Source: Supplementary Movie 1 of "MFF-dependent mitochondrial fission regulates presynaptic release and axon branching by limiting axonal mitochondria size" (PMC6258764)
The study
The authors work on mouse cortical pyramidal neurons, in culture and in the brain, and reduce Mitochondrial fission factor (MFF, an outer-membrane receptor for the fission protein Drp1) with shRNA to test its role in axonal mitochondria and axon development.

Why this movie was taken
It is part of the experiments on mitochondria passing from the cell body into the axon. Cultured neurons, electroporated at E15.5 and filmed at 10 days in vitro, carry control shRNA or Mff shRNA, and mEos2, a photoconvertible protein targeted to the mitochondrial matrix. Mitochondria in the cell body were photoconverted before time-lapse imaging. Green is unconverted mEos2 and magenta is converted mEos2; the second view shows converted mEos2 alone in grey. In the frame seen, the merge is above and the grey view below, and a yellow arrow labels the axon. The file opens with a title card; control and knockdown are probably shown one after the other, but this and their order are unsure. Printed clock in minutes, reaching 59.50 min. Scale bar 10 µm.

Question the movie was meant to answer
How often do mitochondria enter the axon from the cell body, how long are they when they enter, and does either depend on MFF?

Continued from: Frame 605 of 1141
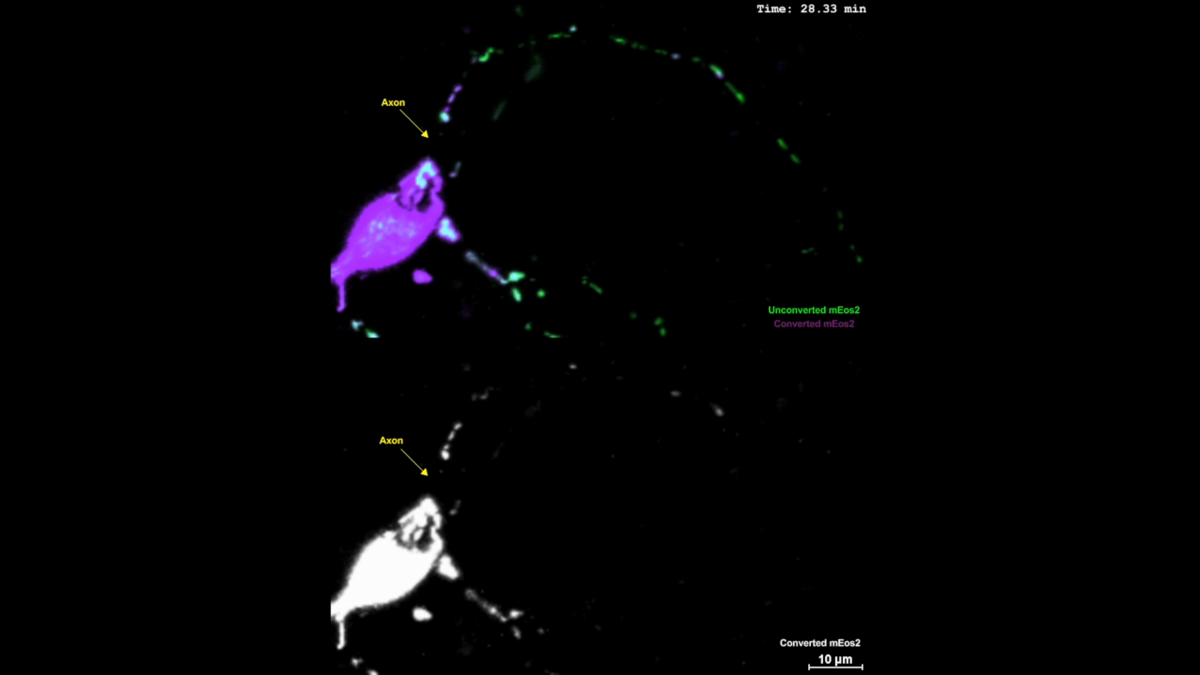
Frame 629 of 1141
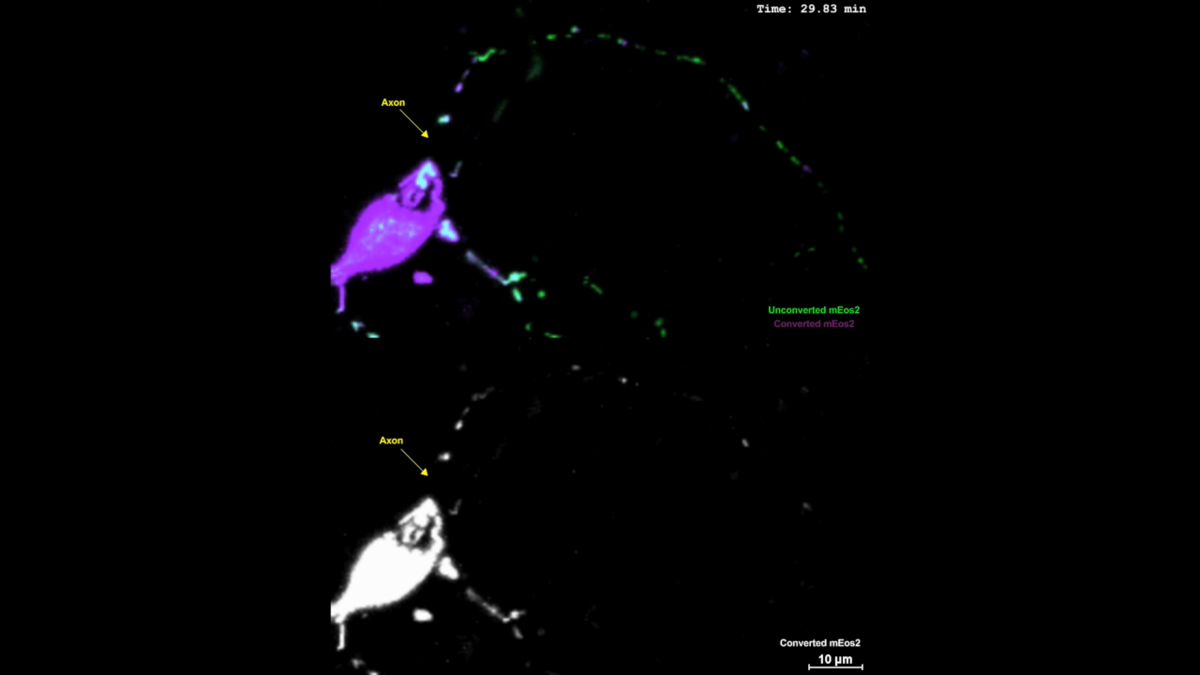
The control neuron now carries somatic mitochondria rapidly along its axon. One of the two short converted mitochondria just beyond the parked one leaves after 28.33 min, overlaps the long resident by about 29.00 min, passes the next one by 29.67 min and reaches 29.83 min still compact. That is roughly 35 µm in 90 s, about 0.4 µm/s, within the range for kinesin-driven transport elsewhere. The slow advance at the base therefore probably reflects pausing, not weak motors.

The resident gains converted signal only while the traveller is alongside and loses it afterward, which strengthens the case for overlap over lasting fusion. Farther out, two more small converted mitochondria advance, converge and separate again, now reaching the distal bend; one may have overtaken the other.

The other proximal newcomer and the parked mitochondrion barely move, so transport is regulated organelle by organelle. No new entry from the cell body is clear.

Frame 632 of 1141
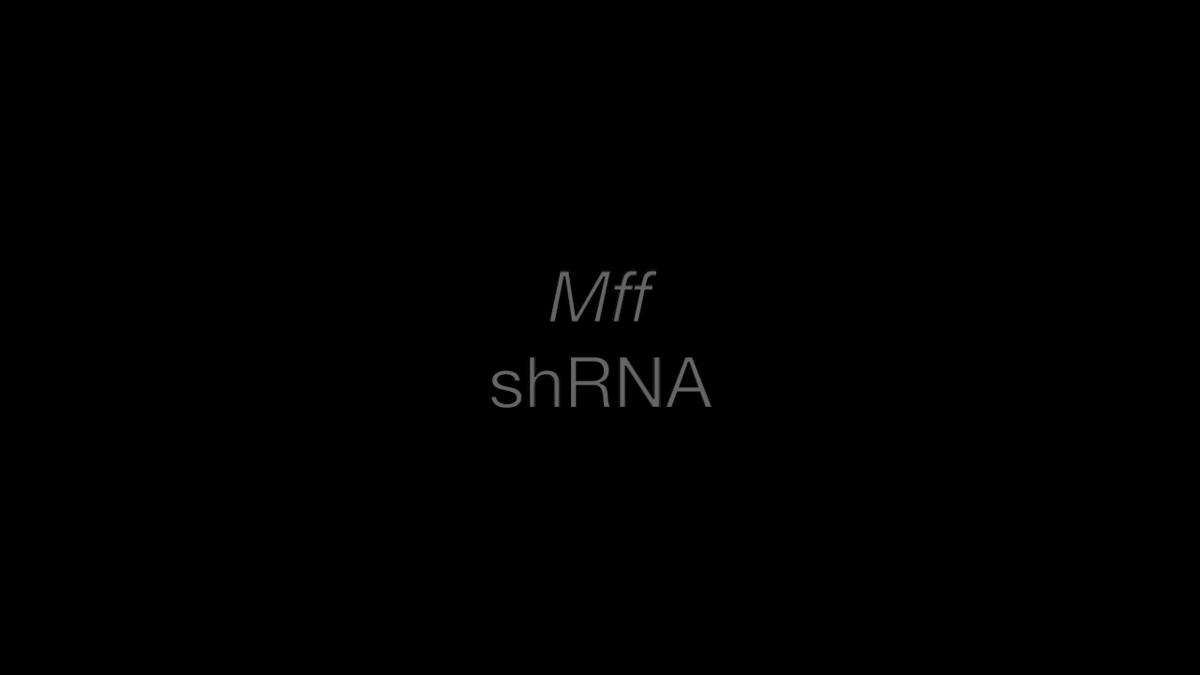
The control neuron's record ends at 29.83 min, and the next section, now announced as "Mff shRNA", should show a neuron with reduced MFF; no cell is visible yet. With MFF present, the control axon received about four or five converted mitochondria from the cell body in about 30 min, all about 1-2 µm long: two bright ones that advanced slowly and two or three dimmer ones that left the base within tens of seconds. That corresponds to roughly eight to ten per hour in this one axon, so entries must be compared per unit time if the knockdown runs to 59.50 min.

The hairpin has probably been acting since shortly after electroporation, so the coming neuron should show the long-term result of reduced MFF, not an acute block. In other cells, MiD49, MiD51 and Fis1 can also engage Drp1, and knockdown may leave some MFF, so some short mitochondria would not rule out a role for it. Long newcomers arriving at a similar rate would suggest that fission sets cargo size without limiting transport; fewer arrivals would suggest that large size, or failure to be cut free, also limits entry.

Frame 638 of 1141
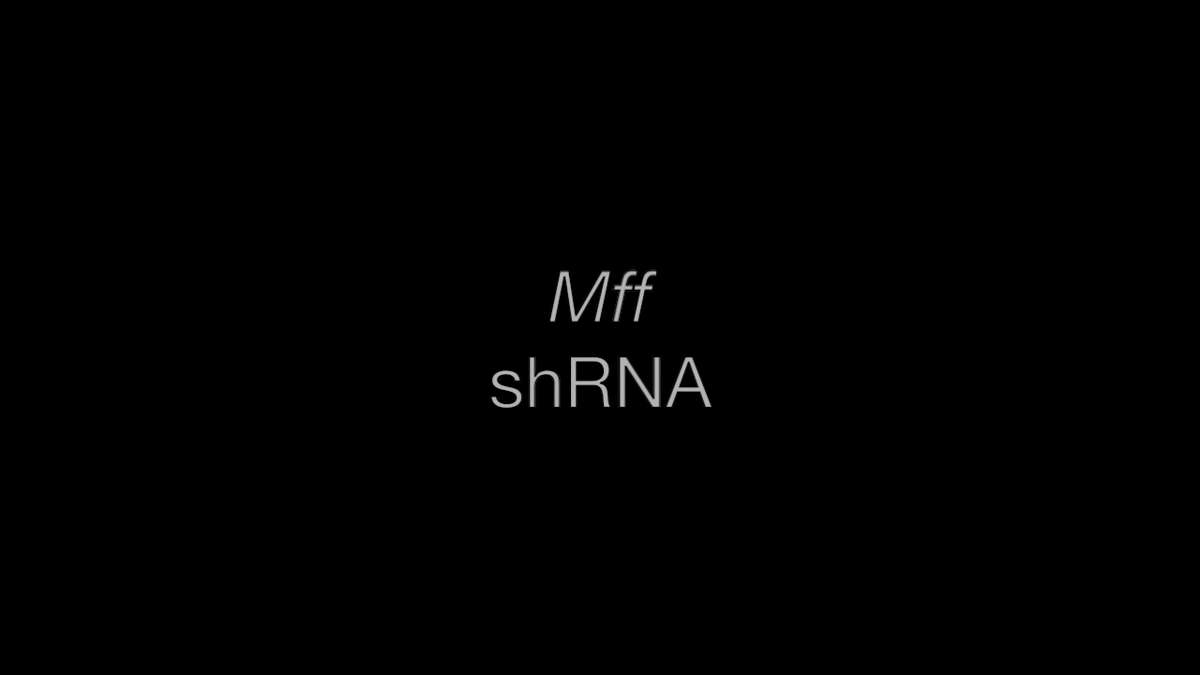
The MFF-knockdown neuron is still out of view: its "Mff shRNA" card is only brightening, with no mEos2 signal, so mitochondrial entry and length with reduced MFF remain unobserved.

When it appears, its unconverted residents can be read first, because they record what days of reduced MFF have done to the axon. Fusion by mitofusins and OPA1 should continue while Drp1 recruitment is weakened, so residents longer than the control's mostly short ones would suggest that the knockdown is working in this cell. Only newcomers from the cell body can then show whether that extra length is already present at entry. Longer newcomers would also carry more matrix and membrane each, so an unchanged number of entries could still mean more mitochondrial material delivered to the axon. That is a prediction, and one neuron can only illustrate it.

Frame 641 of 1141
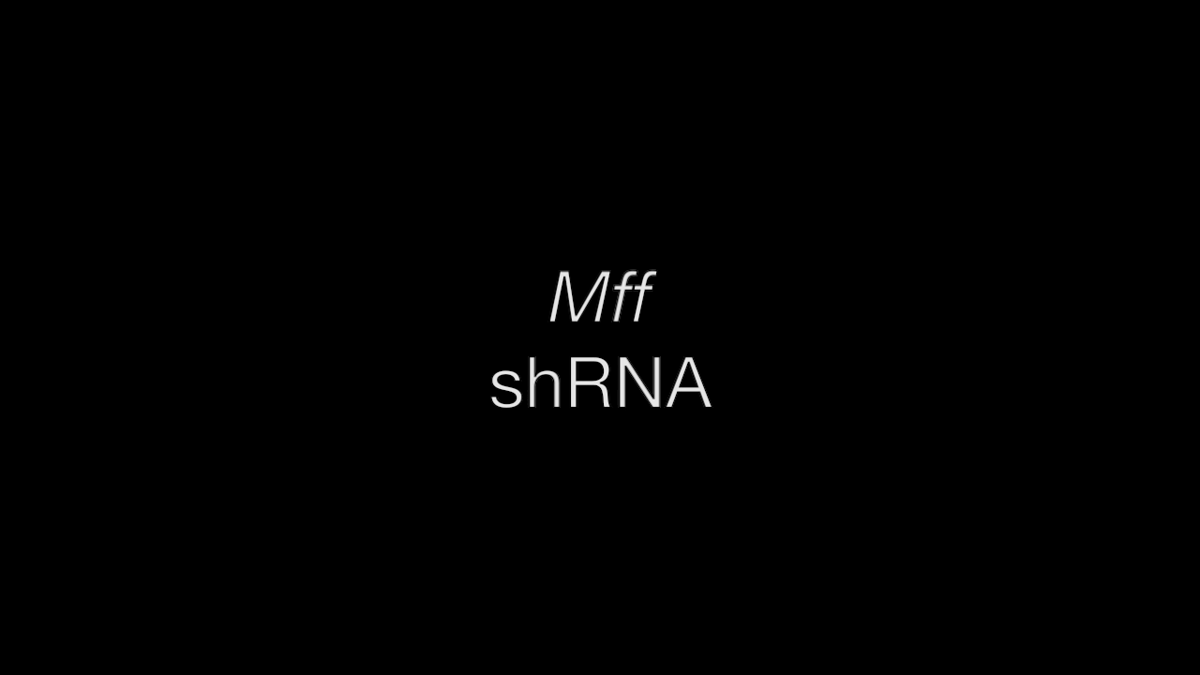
The MFF-knockdown neuron is still not in view: its "Mff shRNA" card has only brightened further, so mitochondrial entry and length with reduced MFF remain unobserved.

Reduced fission could also change how the label itself should be read. Matrix proteins diffuse within seconds to minutes along a continuous mitochondrion, so if a long tubule spans the cell body and the axon's base, converted mEos2 made in the cell body could spread into its axonal part without the organelle moving. Converted signal would then extend outward from the axon's base while staying connected to the cell body and becoming fainter with distance. A true entry should instead carry its label outward as a unit, with both its leading and trailing ends advancing and a gap opening behind it. Seeing that trailing end will therefore matter more here than for the control's compact newcomers.

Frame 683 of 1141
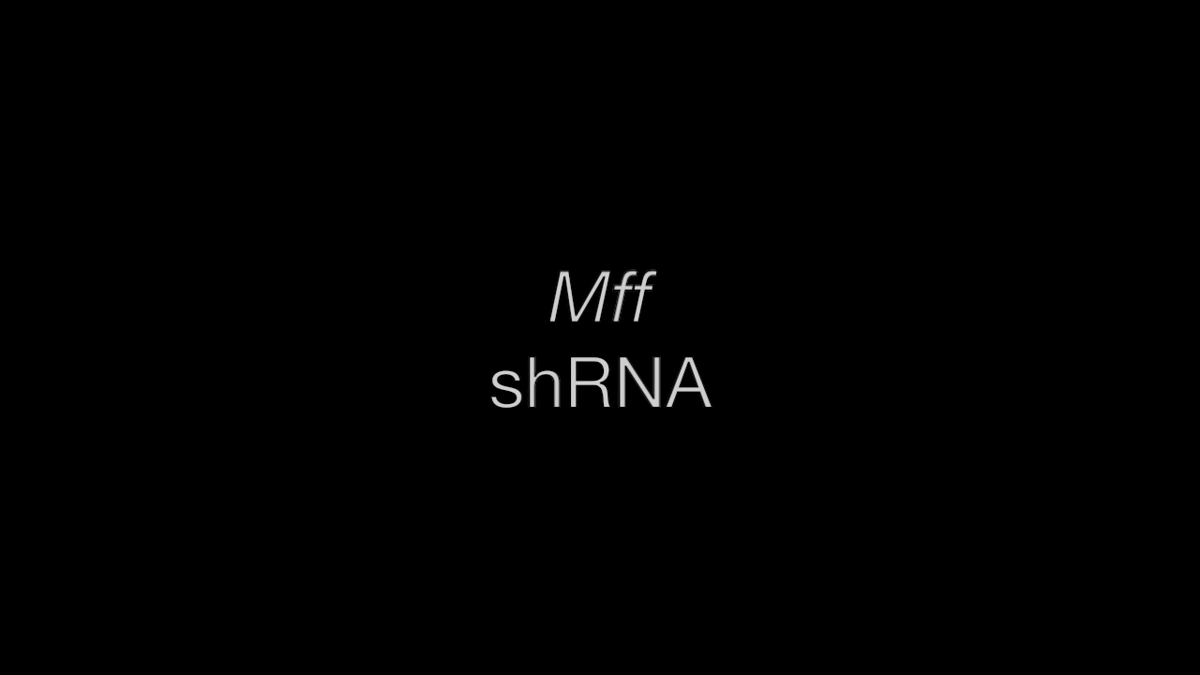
The MFF-knockdown neuron is still out of view: its "Mff shRNA" card peaks and starts to fade with no mEos2 signal, so mitochondrial entry and length with reduced MFF remain unobserved.

Movement beyond the axon's base will be worth comparing too. Mitochondria attach to kinesin and dynein through Miro and TRAK adaptors on the outer membrane, so a longer one could carry more motors as well as more drag, and its speed need not fall in proportion to its length. The control's fast traveller, at about 0.4 µm/s, gives a rough reference. A long newcomer moving at a similar speed would suggest that the transport machinery copes with larger cargo; one that stalls near the base would point to a size limit there, although the control's short newcomers also paused, so a single stall would not be enough.

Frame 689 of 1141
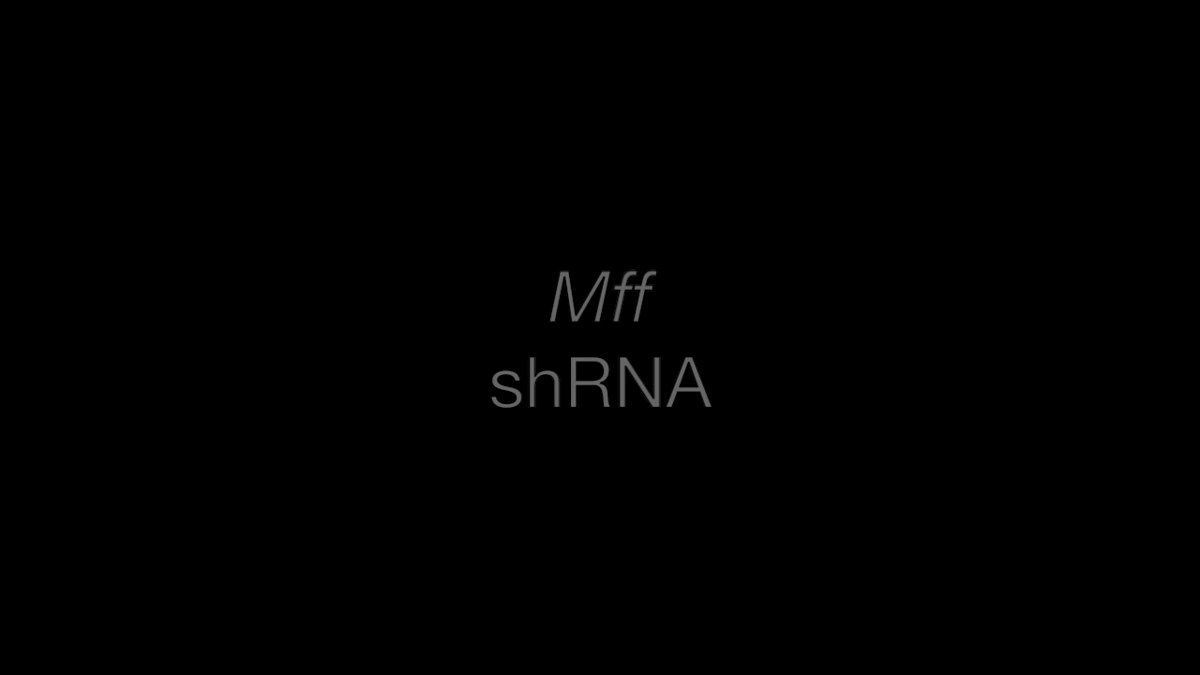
The MFF-knockdown neuron is still out of view: its "Mff shRNA" card continues to fade with no mEos2 signal behind it, so mitochondrial entry and length with reduced MFF remain unobserved.

The size at which a mitochondrion enters could matter long after it has parked. Axonal mitochondria take up calcium through the uniporter in the inner membrane, and at presynaptic sites this can help shape the calcium that triggers transmitter release. A longer mitochondrion has more inner membrane and matrix, so if reduced MFF lets long ones in, each could probably remove more calcium locally, provided its membrane potential is normal. mEos2 reports matrix shape and origin, not calcium or membrane potential, so this movie can test only the first step: whether larger organelles are delivered.

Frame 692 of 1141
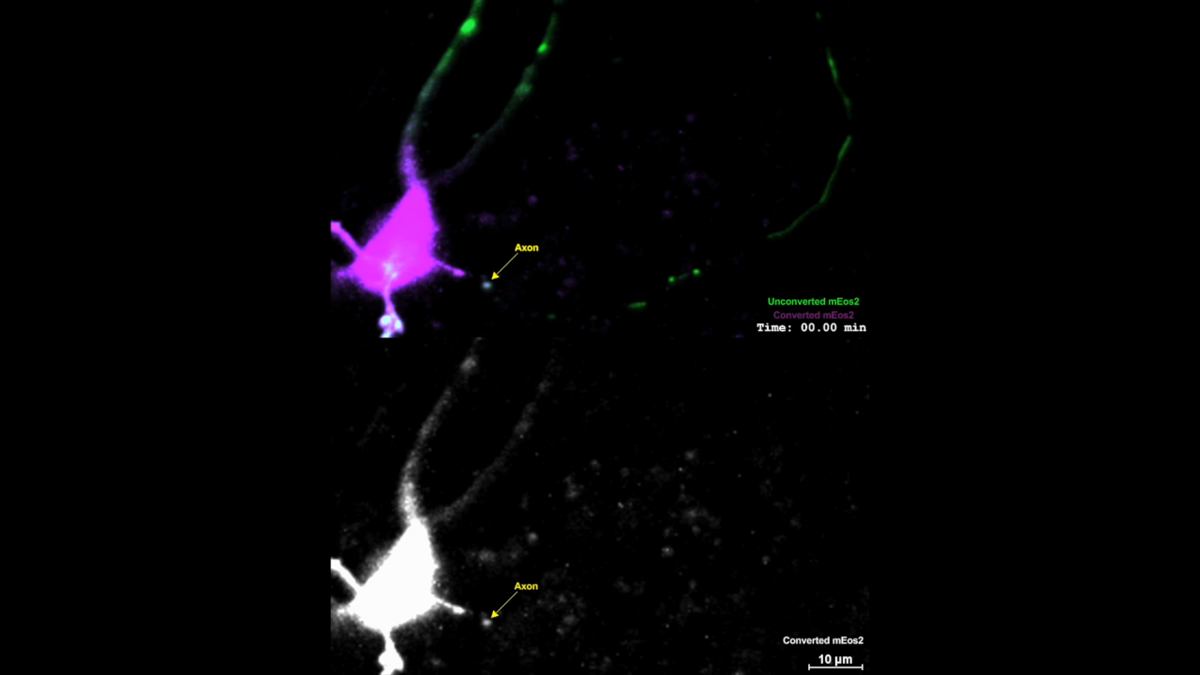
The MFF-knockdown neuron, now visible at 0.00 min, already keeps much longer mitochondria in what is probably its distal axon: unconverted mEos2 runs there in thin stretches of roughly 10 to over 20 µm, against a few micrometres at most in the control. That fits fusion continuing while Drp1 recruitment is weakened, although closely spaced mitochondria could look like one. Nearer the cell body, residents are still short, about 1-3 µm, so elongation is not uniform; other Drp1 receptors or residual MFF could explain this.

At the axon's base, converted signal reaches about 5 µm from the cell body and remains attached, ending some 5 µm short of a compact, mixed-label mitochondrion at the arrow. Both are present at the start, so neither counts as an entry. The attached stretch could be a long mitochondrion positioned to leave; its trailing end must separate to show that. In the dendrites, converted label grades into unconverted, consistent with matrix mixing along connected tubules or with stray conversion light.

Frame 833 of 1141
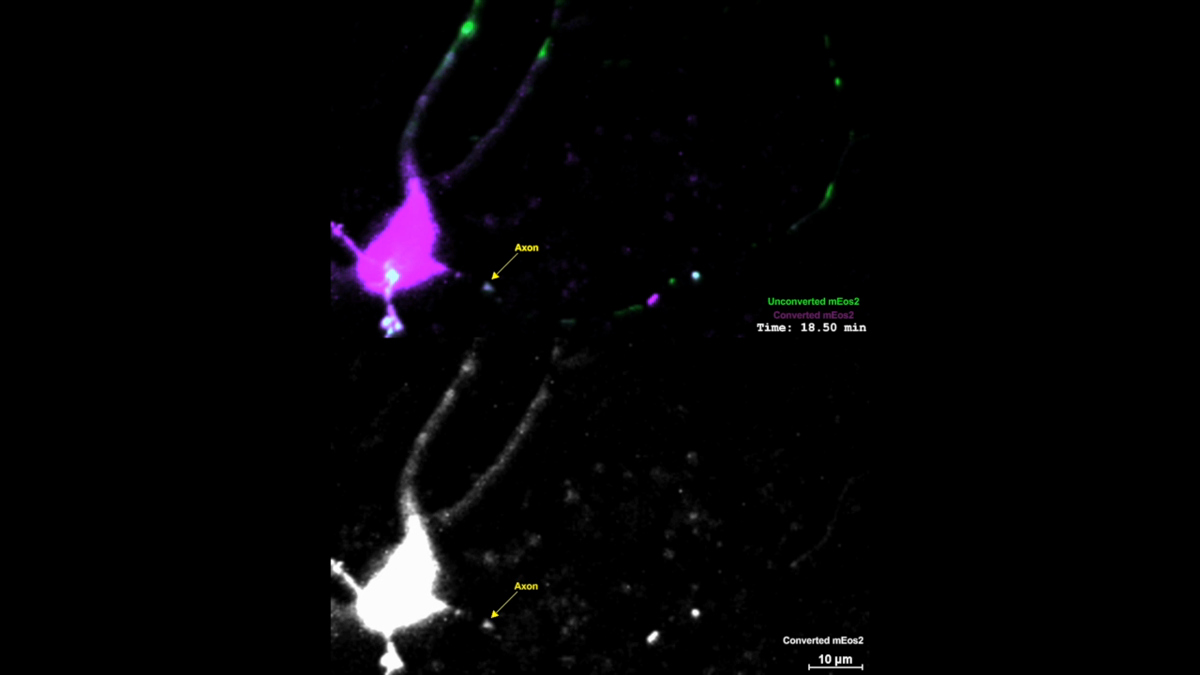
The MFF-knockdown neuron has now delivered two converted mitochondria larger than the control's. The first stays attached to the cell body through 6.00 min, but by 9.50 min its trailing end is free: roughly 5 µm long, against 1-2 µm in the control. A second, about 3-3.5 µm long, emerges from the cell body at 10.50 min while the first is still separate ahead of it, so this is another entry and not a division of the first. Elongation is therefore already present at entry, supporting a role for MFF before or during it.

Both then travel. By 12.00 min the first is some 12 µm beyond the parked mitochondrion, where the second pauses until about 15 min before covering about 30 µm by 18.50 min.

As the first moves out it stretches into a thread of about 8-12 µm and by 15.50 min meets a compact resident about 40 µm past the parked one. That resident had shown almost no converted mEos2; afterward it stays strongly converted while keeping its unconverted label, and a dim converted thread moves on from it. Lasting transfer suggests fusion followed by separation, although the newcomer's bright rear end could simply have been left there.

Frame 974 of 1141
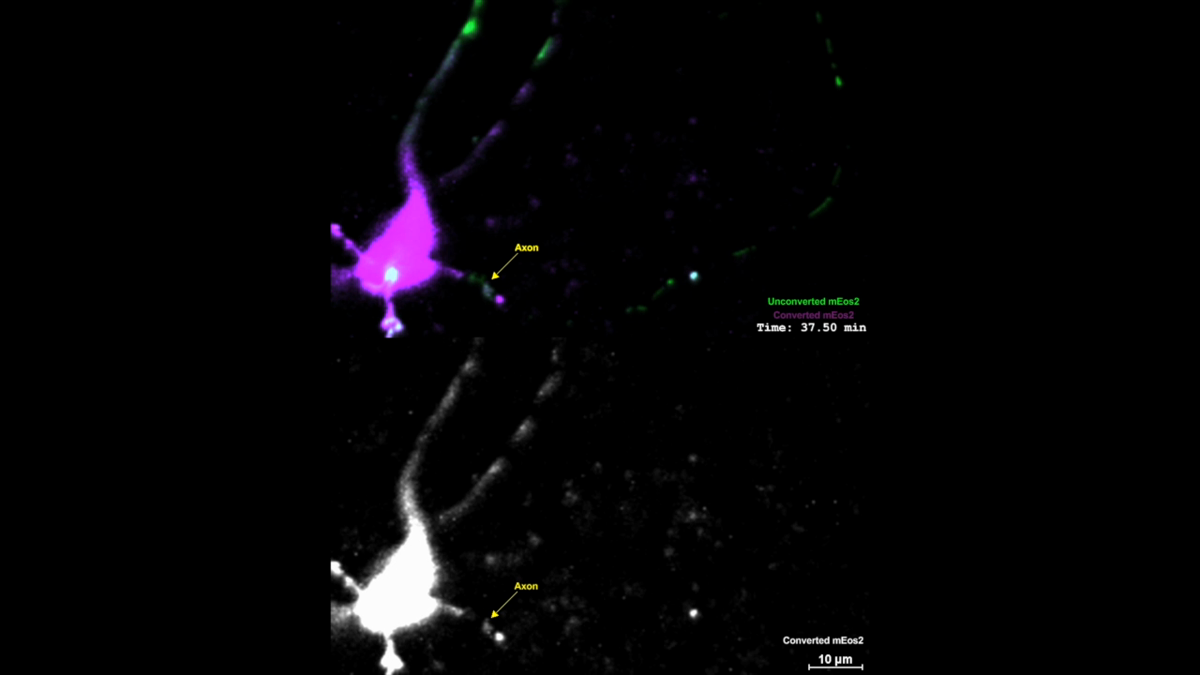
The MFF-knockdown neuron now sends a very long mitochondrion into its axon. The earlier, shorter traveller first runs about 50 µm between 18.50 and 22.00 min (roughly 0.23 µm/s), passing the converted resident without visible loss, and was gone from view by 25.00 min, so reduced MFF does not block sustained transport.

At 28.00 min a converted thread reaches about 13 µm from the cell body past the parked mitochondrion. Between 29.50 and 30.50 min it draws out through the axon while its trailing end comes away from a compact unit of 1.5-2 µm. By 31.00 min the free thread is about 20 µm long, and its trailing end alone then moves almost 80 µm by 33.50 min, about 0.5 µm/s. Both ends advance, so this is a moving organelle, not label spreading through a resident, and its length does not slow it.

The compact unit settles beside the parked mitochondrion to 37.50 min. It was either cut off by residual fission or travelled alongside, so elongation at entry is not uniform.

In one dendrite, a seemingly continuous converted stretch separates into pieces, by movement or remaining Drp1 activity.

